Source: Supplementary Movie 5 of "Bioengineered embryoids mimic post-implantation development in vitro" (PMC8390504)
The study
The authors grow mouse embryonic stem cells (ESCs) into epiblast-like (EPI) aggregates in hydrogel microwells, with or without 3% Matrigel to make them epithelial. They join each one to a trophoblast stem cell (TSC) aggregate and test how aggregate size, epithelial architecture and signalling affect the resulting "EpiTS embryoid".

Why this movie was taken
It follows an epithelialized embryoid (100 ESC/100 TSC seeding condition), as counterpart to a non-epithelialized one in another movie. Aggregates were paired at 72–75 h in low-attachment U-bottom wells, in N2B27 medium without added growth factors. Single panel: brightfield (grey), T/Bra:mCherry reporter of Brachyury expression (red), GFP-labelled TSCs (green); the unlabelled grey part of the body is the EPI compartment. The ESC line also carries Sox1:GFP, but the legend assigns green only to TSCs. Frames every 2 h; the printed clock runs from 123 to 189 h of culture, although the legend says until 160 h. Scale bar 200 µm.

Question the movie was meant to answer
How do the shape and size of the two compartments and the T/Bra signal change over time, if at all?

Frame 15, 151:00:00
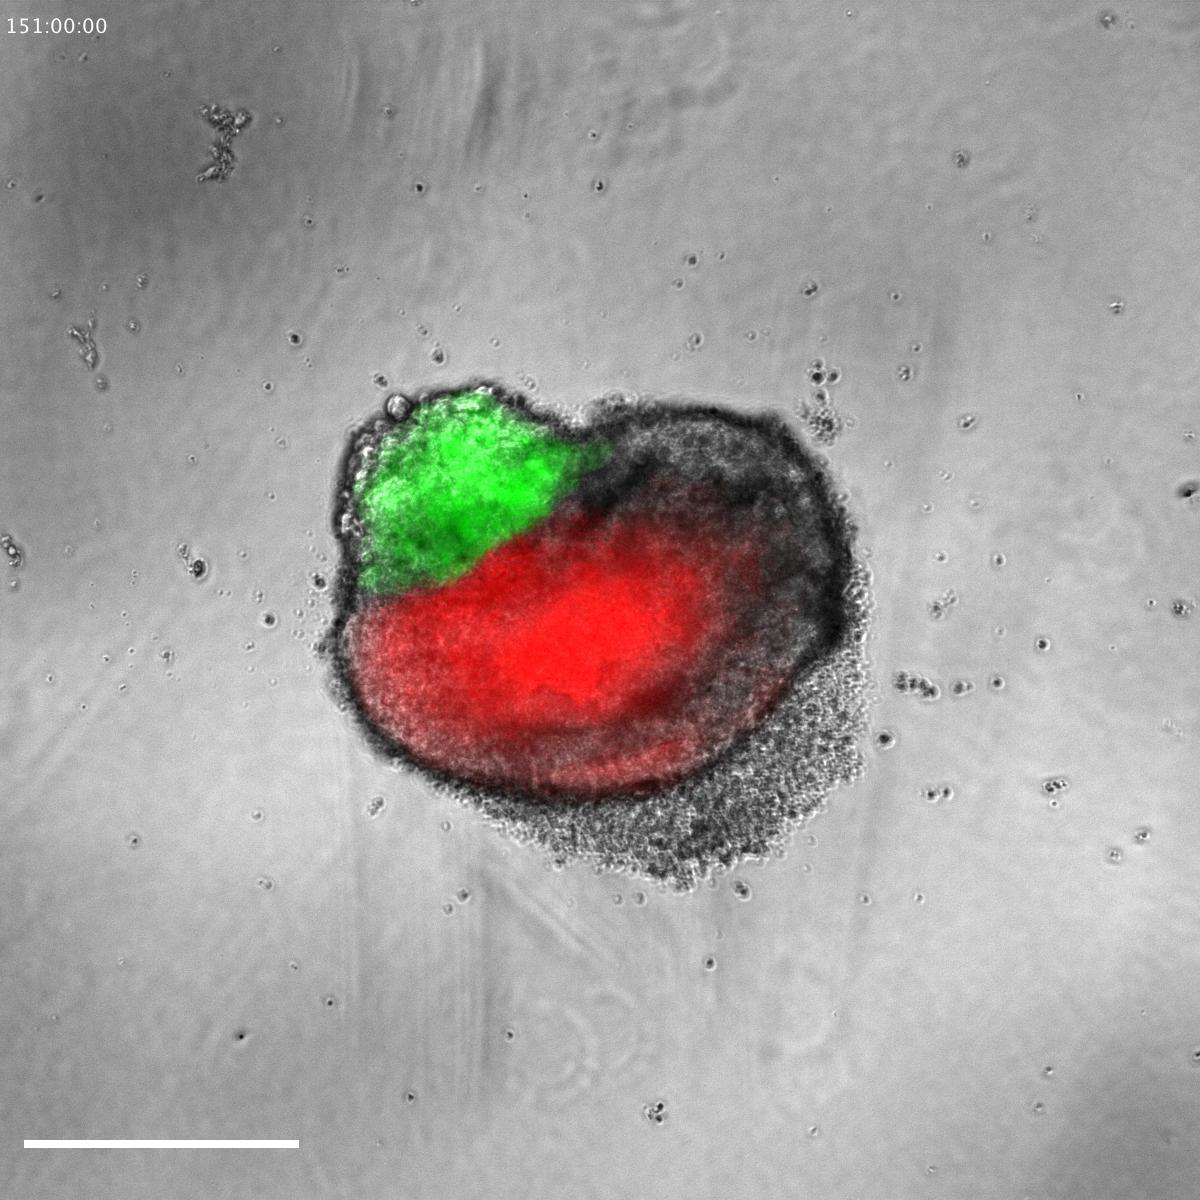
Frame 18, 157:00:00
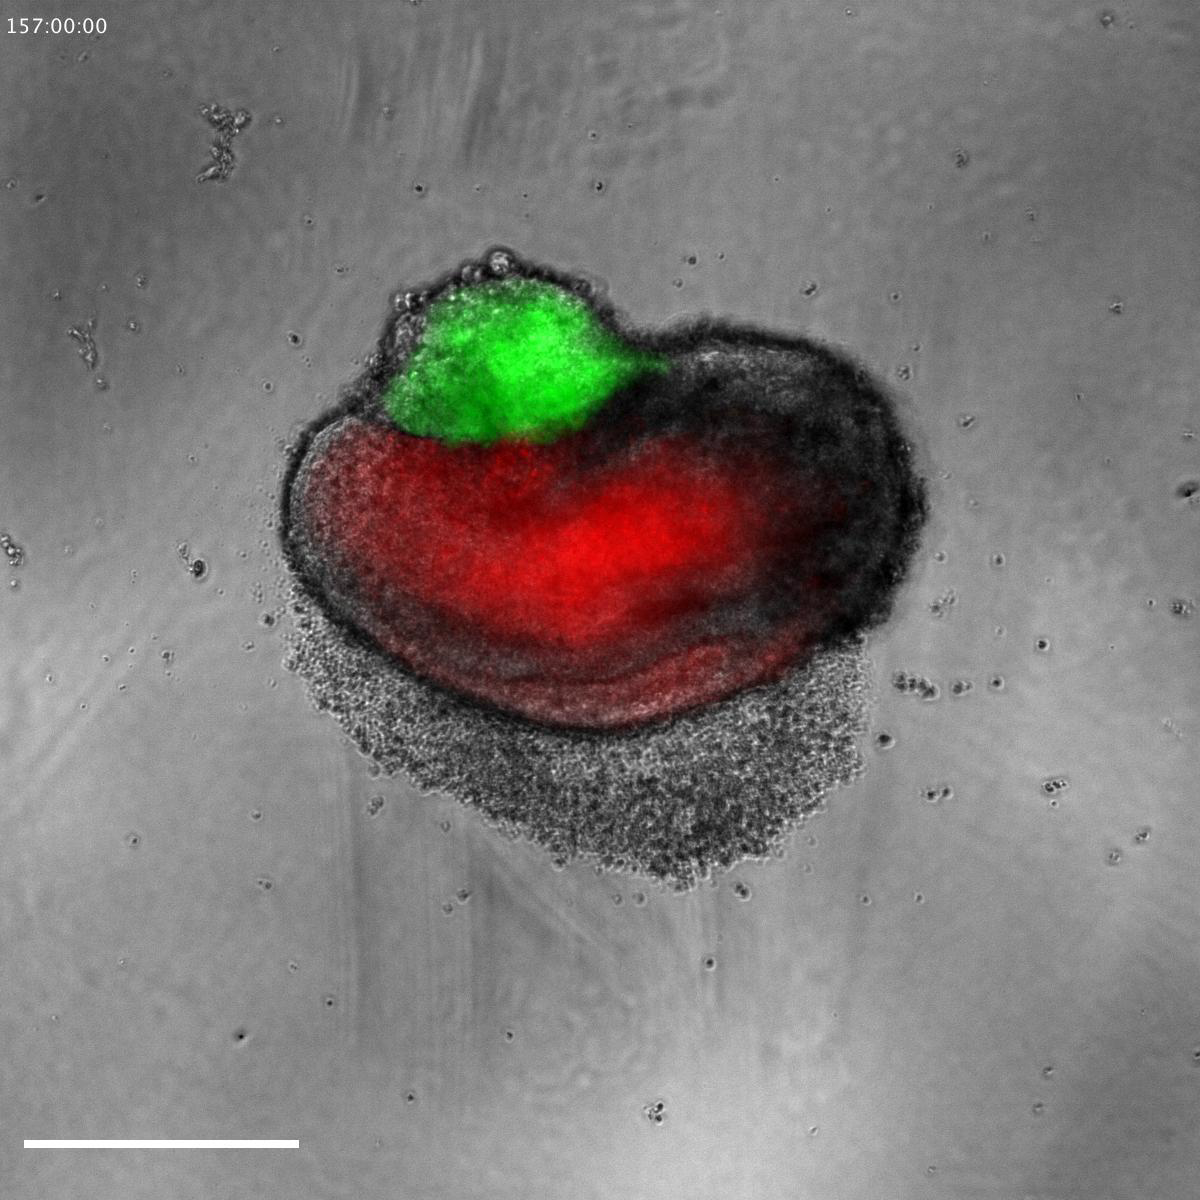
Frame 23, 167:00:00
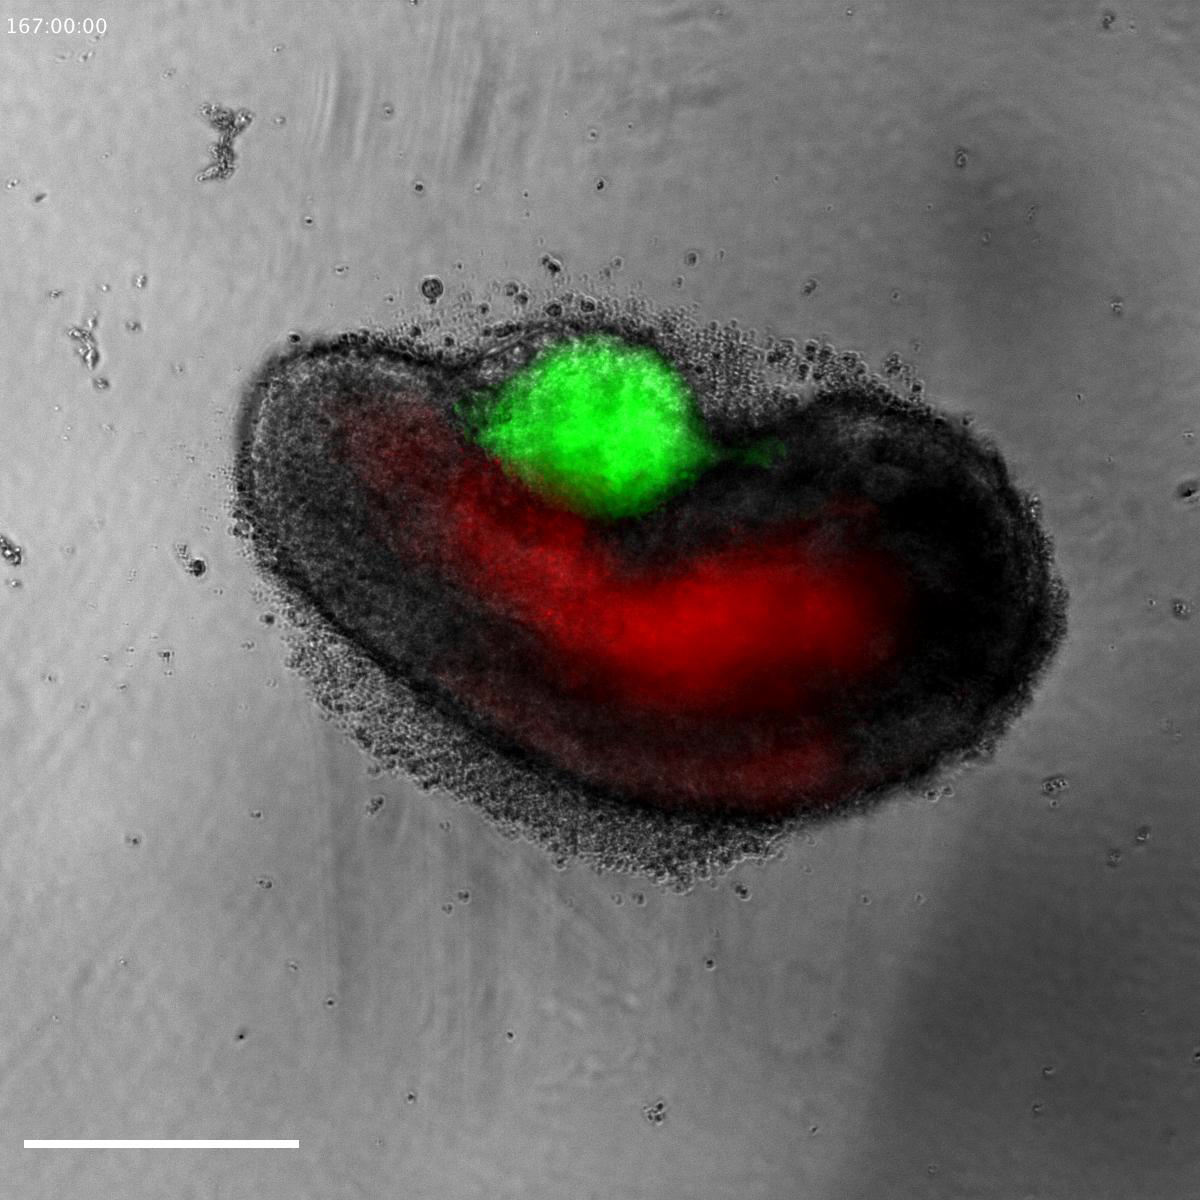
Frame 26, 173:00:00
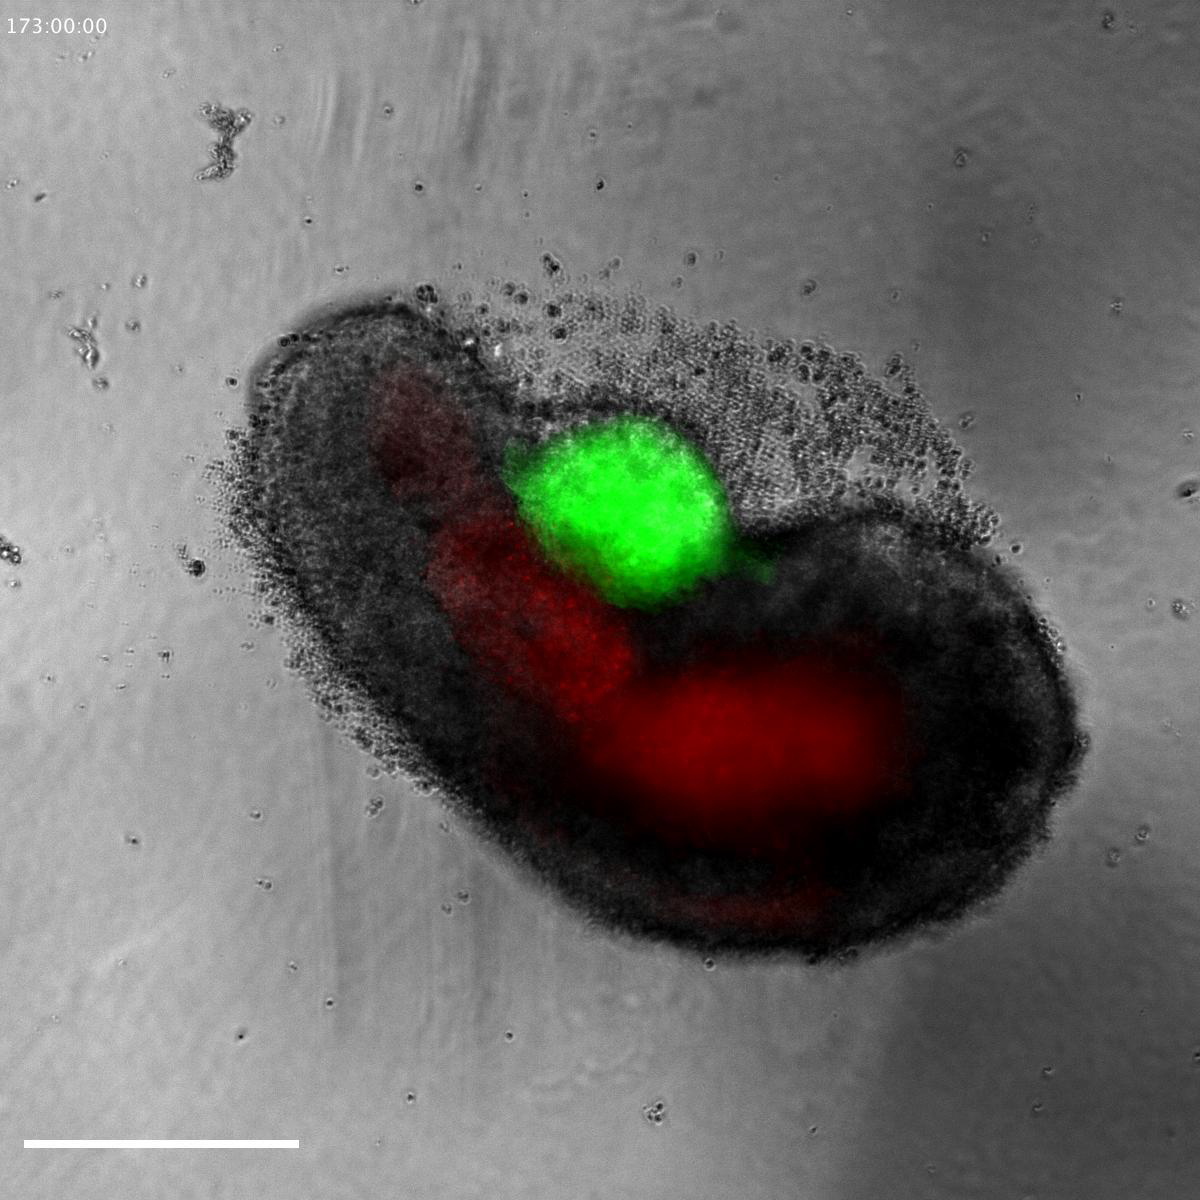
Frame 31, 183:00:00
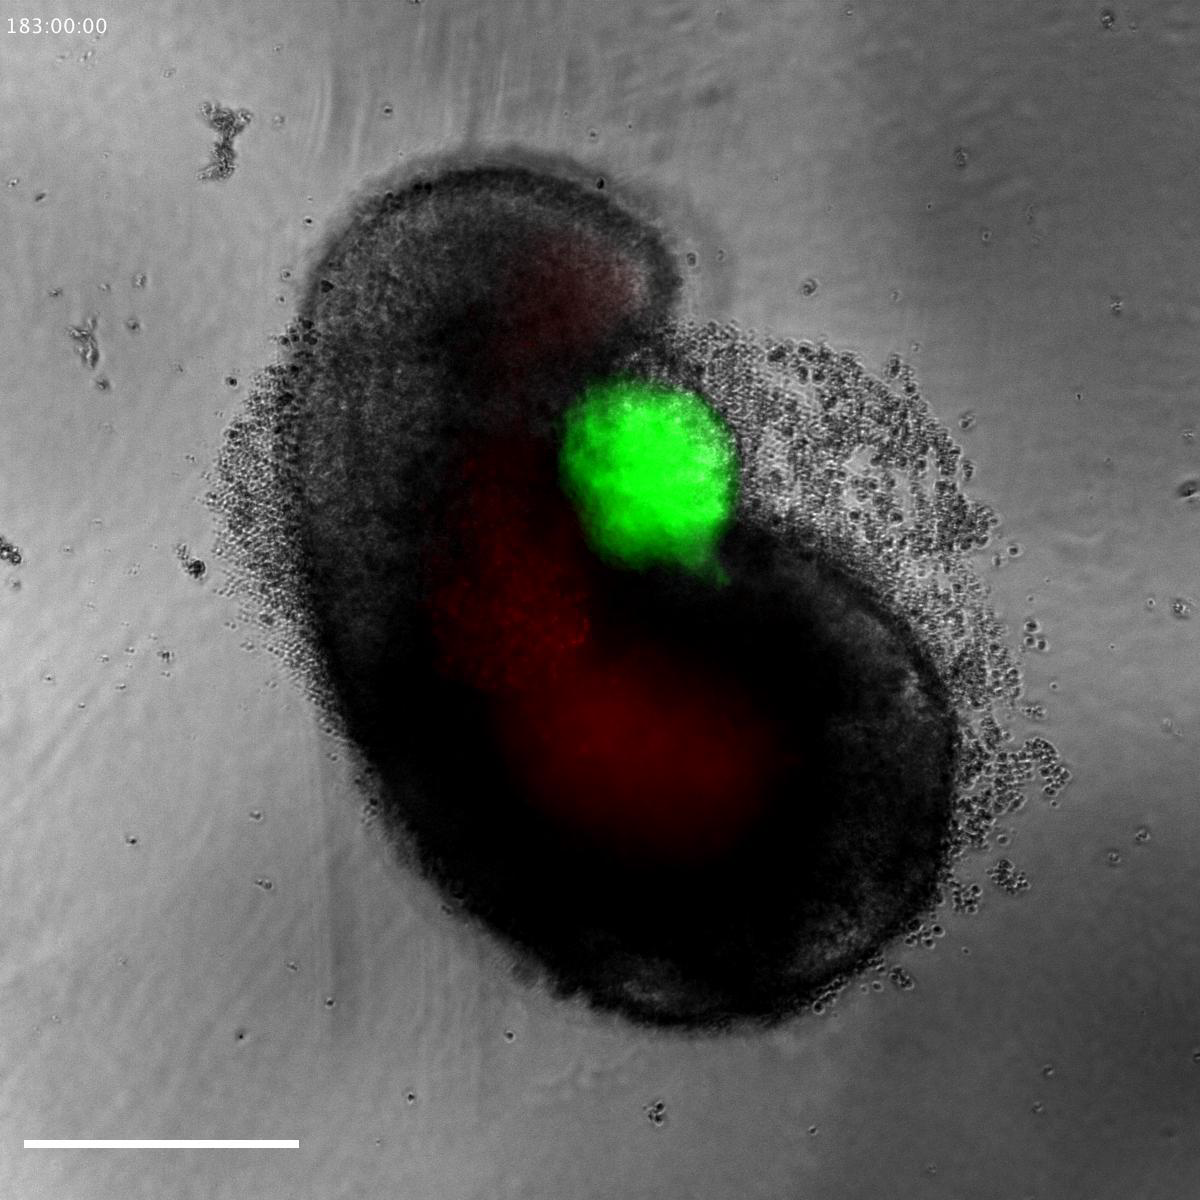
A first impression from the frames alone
The EPI elongates at both ends with T/Bra in the middle. Seen: the body grows from about 465 to 665 µm by extending on both sides of the TSCs, while the strong reporter is axial and both ends are weak or negative. Depth opposite the TSCs does not clearly narrow after 157 h. Established: in elongating gastruloids T/Bra lies toward the one end that leads extension. Inference: growth is probably distributed, or internal swelling is directed along a non-growing TSC cap, rather than led by one posterior tip.

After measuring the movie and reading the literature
Embryoid lengthens both ways, but its ends differ
In one filmed mouse stem-cell embryoid the body lengthens on both sides of its trophoblast cap while its Brachyury reporter sits mostly inside, yet the two ends are not alike: faint reporter later appears near the curled tip of one end and never near the other.

First, what cannot be tested here: lobe identity needs stains of this embryoid, and growth sharing needs 3D lineage and division maps. My attempt to track tissue texture failed.

The first reader saw an embryoid lengthen on both sides of its trophoblast (TSC) cap with the Brachyury reporter in the middle. In this one embryoid that is there. From 157 to 173 h the epiblast-derived body grew from about 450 to 664 µm. From the TSC centre the left side gained about 114 µm and the right about 100 µm; projected area rose 61%. TSC area was steady in these frames, so tilting is unlikely to explain the gain.

The ends are not equivalent. At 157 h red reached within 15 µm of the left tip. It withdrew to 92 µm by 169 h, while a separate faint patch appeared in that lobe and ended in its hooked tip by 185-189 h. On the right the nearest red kept receding and stayed beyond 100 µm from 169 h. The window therefore includes a phase when both ends are dim.

My preferred reading is one head-tail axis with TSCs on its flank: left tail-like, right anterior. The paper's stains at 168 h show a slim tip with a T/BRA and FOXA2 stripe and a broad opposite OTX2 and TUJ1 end, and its text describes tip restriction followed by a trailing stripe. In 3 of 3 usable late movies red lies near one end.

Several measurements speak against a leading posterior tip. Lengthening was fast while the left tip was almost negative, and stopped (664 to 662 µm) when red returned near it, although curling shortens that measure. The right side gained nearly as much. The left lobe's narrowing was gone at 181 h. The late tip signal is weak, about 9 grey levels, and its distance depends on where the curled tip is placed: the straight-axis end bin stays at zero. So the reader's doubt about one leading tip is fair, while distributed growth remains untested and swelling has little support.

The geometry does not repeat in the other movies (0 of 3 usable). Movie 9, labelled LeftyA, is identical to Movie 8, labelled Dkk1, in nine of nine frames, so probably one file is misplaced.

The paper's Fig. 4a already displays the same shape with axial red short of both ends. Gastruloids also enlarge without strongly localised proliferation. Supplementary Figs 7 and 8 were not available. What remains is a per-side measurement in one embryoid: real, modest and mostly already displayed.

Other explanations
1. Growth spread through the body with no leading tip (first reader's main inference). For: area +61%, near-equal gains, reporter absent from both tips at 165-173 h. Against: nothing direct; untested, since body patches matched poorly (median NCC 0.41-0.46). It can be true together with the best explanation. About 50% that growth is broadly distributed; about 20% that it is so with no head-tail difference between the lobes (against this: red returns at one end only).
2. Internal swelling guided by a non-growing TSC cap. For: TSC area flat. Against: the body darkens and no enlarging cavity is seen; the paper says the lumen collapsed by 120 h. About 7%.
3. Two posterior poles. Against: no red near the right tip after 169 h, though dark tissue could hide weak signal. About 3%.
4. Flattening, roll or unbending as the main cause. For: curved body, TSC area change at 155-157 h, one view only. Against: area rises, brightfield darkens, TSC area stable in the window. About 10%; a minor share is likely.
5. Dense tissue hides red. Possible at the right end; not at the more translucent left end.

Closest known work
Nearest, opened: PMC8390504 (source). Same system and same geometry in Fig. 4a. Left as new: only the numbers for each side (+114 and +100 µm) and the timing of reporter loss and return at one end, in 1 embryoid.
PMC5702072 (passages read): gastruloid T/Bra lies toward one end that leads elongation; long early Wnt exposure gives multiple axes, only some T/Bra-positive. No TSCs.
PMC10866519 (passages read): gastruloids gain about 38% projected area in 5 h without strong localisation of proliferating cells, with hallmarks of convergent extension. So unlocalised growth is already known in gastruloids. No TSCs, no two lobes.
PMC13752376 (abstract passage only): free-floating gastruloids form one posterior axis, laminin-plated ones several.
PMC8172561, PMC9534772 (search abstracts only, not opened): embryoids with an axial chordamesoderm, and ES/TS/iXEN models with headfolds and trunk.

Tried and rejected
Automatic segmentation took in shed cells and, in frames 27-29, a dark corner, so outlines were hand-traced. Patch matching over 2 h steps worked on stationary background (NCC mostly 0.76-0.87) but poorly on the body (0.41-0.46), so its strain values are not used. Movie 9 dropped as an independent case: identical to Movie 8, where Movies 7 and 8 differ by 15-26 grey levels. Movie 6 axis values: frames 28-37 discarded, the mask includes a scratch; frames 41-43 used, also with some scratch in the mask, so the one-ended red there rests partly on the eye. Lobe narrowing on the left was at first read as a lasting difference; the 181 h value (274 µm) removes that.

